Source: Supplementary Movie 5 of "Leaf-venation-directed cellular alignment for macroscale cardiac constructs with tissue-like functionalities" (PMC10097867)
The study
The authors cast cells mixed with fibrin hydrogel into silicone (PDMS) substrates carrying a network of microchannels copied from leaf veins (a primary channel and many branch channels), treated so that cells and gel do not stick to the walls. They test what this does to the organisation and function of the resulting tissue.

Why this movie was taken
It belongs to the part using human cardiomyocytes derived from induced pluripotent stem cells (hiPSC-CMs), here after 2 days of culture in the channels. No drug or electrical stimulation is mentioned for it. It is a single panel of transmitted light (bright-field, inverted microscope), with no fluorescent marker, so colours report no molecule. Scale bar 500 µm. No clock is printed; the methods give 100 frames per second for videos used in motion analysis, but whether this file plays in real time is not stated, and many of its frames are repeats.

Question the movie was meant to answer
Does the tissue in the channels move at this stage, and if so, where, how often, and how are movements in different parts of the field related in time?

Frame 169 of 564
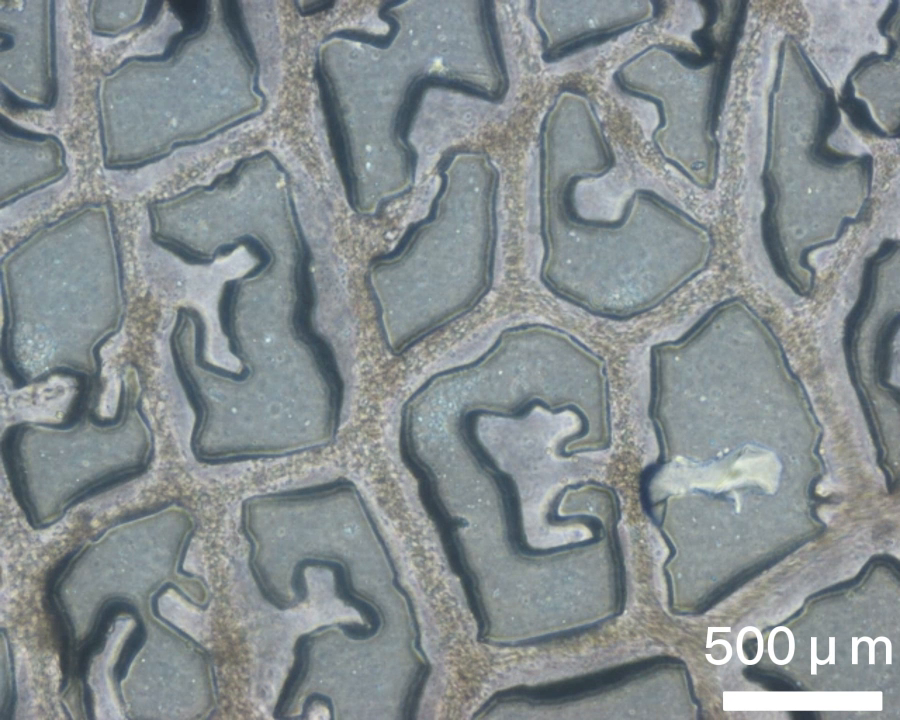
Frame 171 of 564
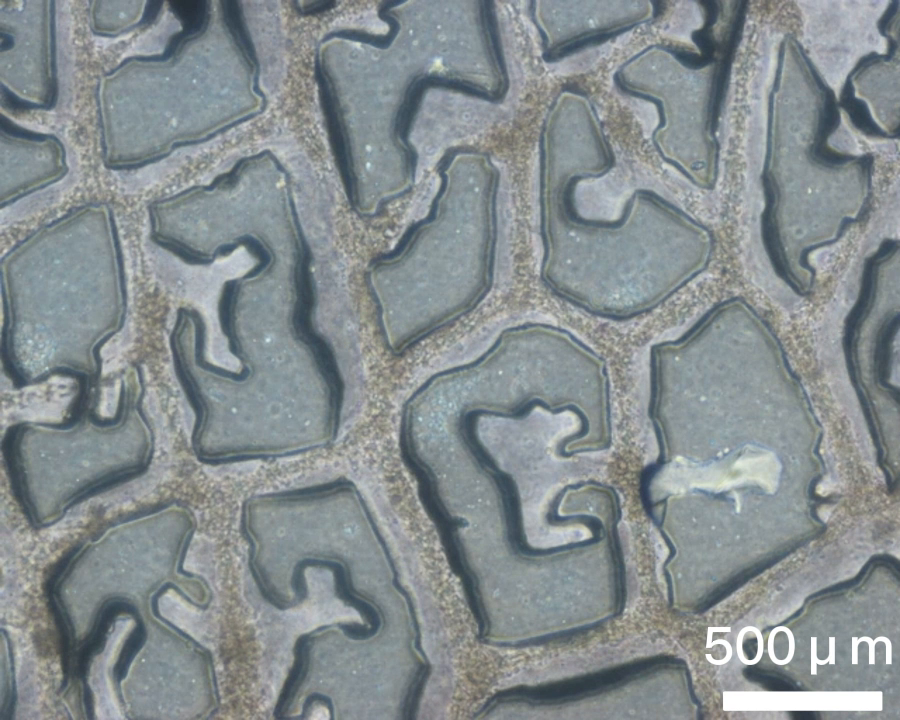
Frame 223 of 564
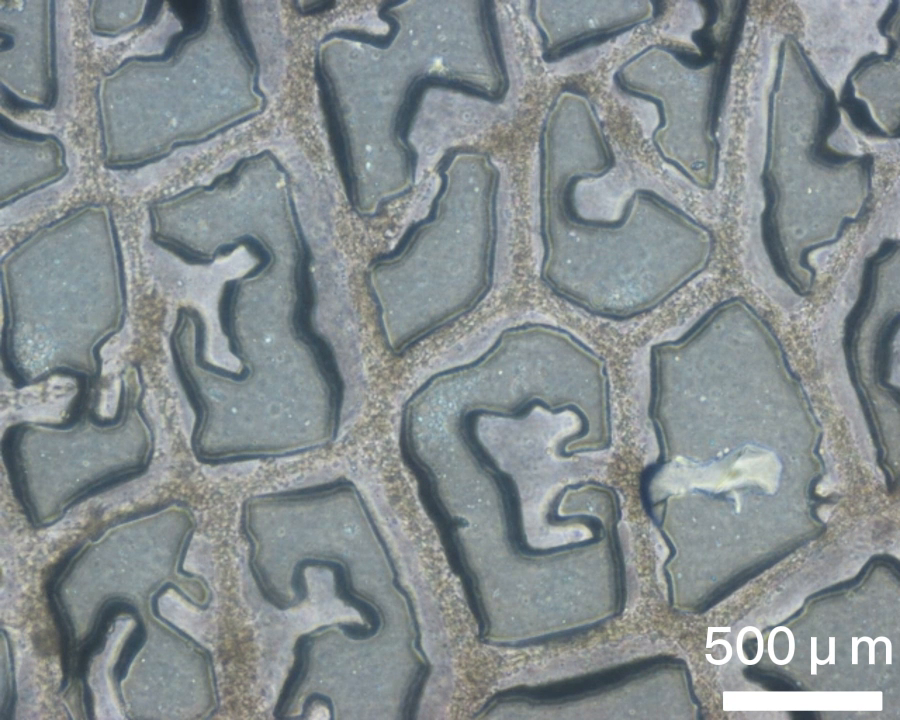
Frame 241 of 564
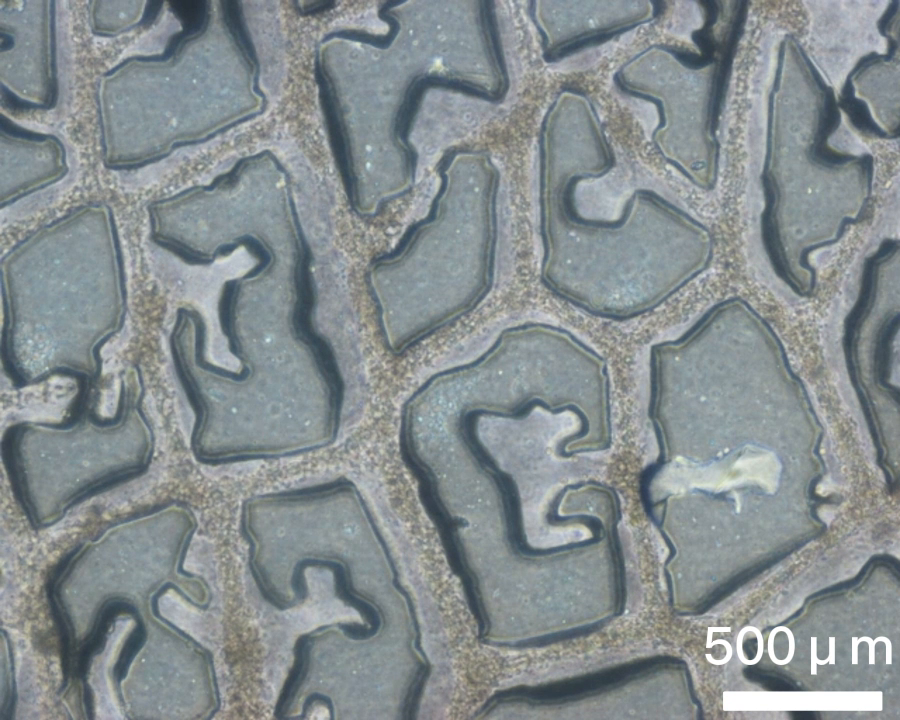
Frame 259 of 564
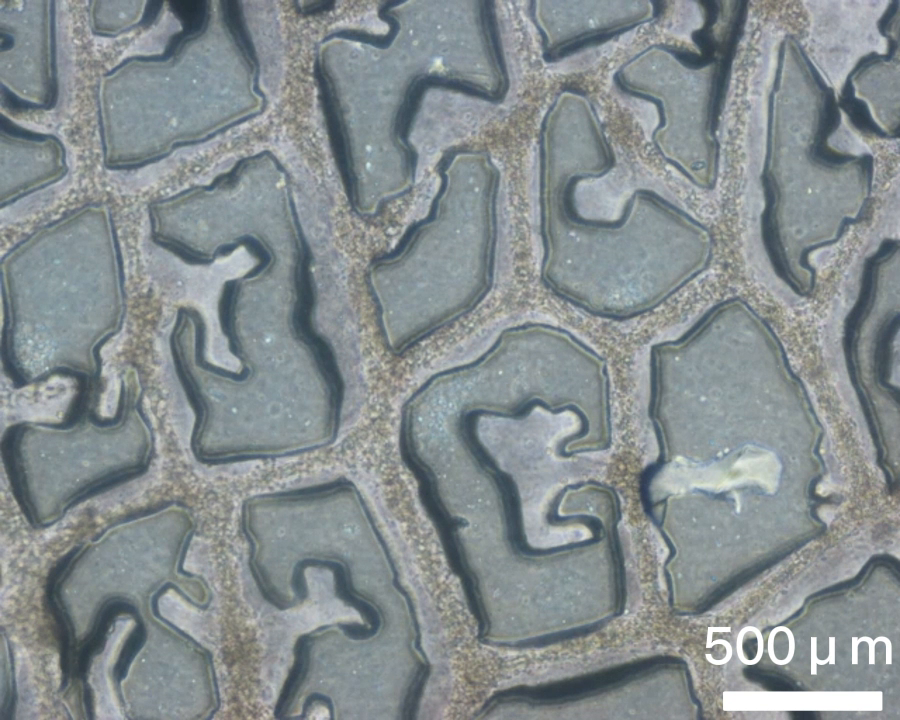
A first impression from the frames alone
If the beat rate is ordinary, activation crosses the net unusually slowly. Frames: the mean lag is about 7 of 53 file frames, roughly 14% of the cycle, over about 1.9 mm in a straight line. This fraction does not depend on playback speed. Inference: for an assumed spontaneous rate of 0.5-1 Hz the lag would be about 0.14-0.28 s and the apparent speed about 7-14 mm/s, somewhat more along the real strand path. Knowledge: confluent hiPSC-CM sheets are usually reported as conducting at several cm/s or more. Possible reasons are young, sparse gap junctions, poorly aligned cells, or current loss where a thin strand feeds several branches. The held images make the lag uncertain (0-14 frames), and contraction is only a proxy for excitation.

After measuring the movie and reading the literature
Young human heart-cell net contracts as slow wave
In one film of a two-day-old net of human stem-cell heart muscle, the left side visibly moved before the right in 9 of 11 beats, by about one seventh of a beat, which suggests an apparent speed of 1-2.5 cm per second, slow but close to what others report for young human heart-cell sheets.

What could not be tested comes first: excitation itself, the film's true frame rate, and the same tissue at a later day. So this report is about the timing of movement in one field over 11 beats; the cause is inferred.

Seen. The film has only about 12 distinct images per beat, refreshed across the whole field at once. In 9 of 11 beats a raw image shows the lower-left crossing displaced while the right side is near rest; in 2 the order is unresolved; in none does the right start first. Folding the beats together, the right junction follows by about 6 frames and the right-hand strand by 7.75 (95% range 5.2-9.0), about 15% of the 52.7-frame cycle. The reader's number is confirmed and tightened, although single beats differ (one needs at least 6 frames, one allows at most about 5).

The paper gives 50-60 beats per minute at day 2. If this tissue beat at that rate, the lag is about 150-180 ms and the apparent speed 12-25 mm/s along strands, or 10-18 mm/s by a stricter criterion.

Not unusual. This is below the engineered tissues that I read (8.7-25 cm/s; 16 cm/s), and two rat films at day 5 show no lag at their resolution (other species, age and signal). But human stem-cell monolayers a week after seeding conduct at 1.2-3.1 cm/s, and these cells had two days. Immature coupling is the simplest cause; it slows mouse stem-cell strands. It is untested here.

Against a pure conduction reading. Contraction is not excitation. Some strands are stretched 2-7% before they shorten, and neighbours about 250 um apart differ by 10 frames. Shortening time is unrelated to distance over all 34 strands (r 0.03) and weakly related in 23 without pre-stretch (r 0.29); r 0.64 appears only in 20 chosen after seeing the data. Peak-speed timing shows no lag. Ten hand-picked strands are broadly ordered, with two clear exceptions. Contraction order departing from excitation order is already published. The speed is therefore apparent, and the film cannot say whether delay builds evenly or jumps at junctions.

The authors call this movie synchronous and show what appears to be this field only as vectors and a time-averaged speed map, so the lag is unreported in what I read. It is a modest result: one more case of slow activation in young human heart cells, not an anomaly. Calcium or voltage mapping of the same net at days 2 and 5 would settle it.

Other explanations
1. Mechanical interaction or uneven excitation-contraction delay as main cause: about 30%; as a contributor, near certain. For: strands 34, 35, 27, 11, 17 are first stretched 2-7% and shorten later; 9, 12, 19, 37 are mainly stretched; 31 and 34 differ by 10 frames about 250 um apart; left reverses direction as the right contracts; all-strand r 0.03; contraction order departs from excitation order in hiPSC-CM sheets. Against: smooth field-scale gradient in first movement, which passive pull could however help to smooth.
2. Two or more loosely locked pacemaker clusters: about 7%. For: the paper says beating began asynchronous. Against: gradual timing, same order in 9 of 11 beats.
3. Frame-repeat artefact: about 3%. Against: global refresh; order visible inside single images.
4. Added delay at branch points (source-sink mismatch): untested as a separate cause; no clear jump seen, sampling too coarse to exclude it.
5. Different beat rate: the cycle fraction is immune; at 120 beats/min the speed doubles to about 2-5 cm/s (arithmetic).

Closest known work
Nearest: PMC9583221 (opened): hiPSC-CM monolayers 7 days after seeding 1.16 (sinoatrial), 1.61 (atrial), 3.09 cm/s (ventricular); EHT about 5 cm/s at day 7. Same: slow conduction in young hiPSC-CMs. Differs: mapped optically, later, no branching net. What is left as new: an apparent contraction-wave speed at day 2 in one leaf-shaped net, and late strands stretched by early ones.
PMC7511828 (opened): in spontaneous hiPSC-CM sheets excitation is unidirectional but contraction starts at several sites and some regions may be passively stretched; 19-23 cm/s at 44-66 days. Same: contraction is an imperfect proxy, passive stretch. Differs: mature sheet.
PMC5705709 (opened): cardiopatches, rising over 3 weeks to 25 cm/s; 8.7 in static culture. Differs: later, dense patch.
PMC4585316 (opened): murine stem-cell strands 5.5 cm/s, explained largely by poor coupling. Differs: mouse, straight strands.
PMC10693443 (opened): strips about 16 cm/s at day 14. PMC5496874 (opened): printed patches, 'relatively slow' conduction put down to immaturity.
PMC5940117 (net-shaped hPSC-CMs): seen in search only, not opened.

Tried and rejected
Peak-speed timing: no lag, wide intervals, several speed peaks per beat; it counts against the reading and is reported as such. Small-window strain map: noisy mosaic of onset times with no clear gradient, replaced by whole-strand lengths. Half-shortening versus distance: r 0.03 over all strands. Automatic 'reverse order' count (9 of 11 beats) rejected because it catches the left passing back through rest later in the beat. The silicone patch chosen as a noise floor in a check reached 4.8 px, so that control failed; I rely instead on the low motion over most silicone islands and the right side's 0.1-0.7 px at rest. Playback rate not recoverable: no mp4 on disk.

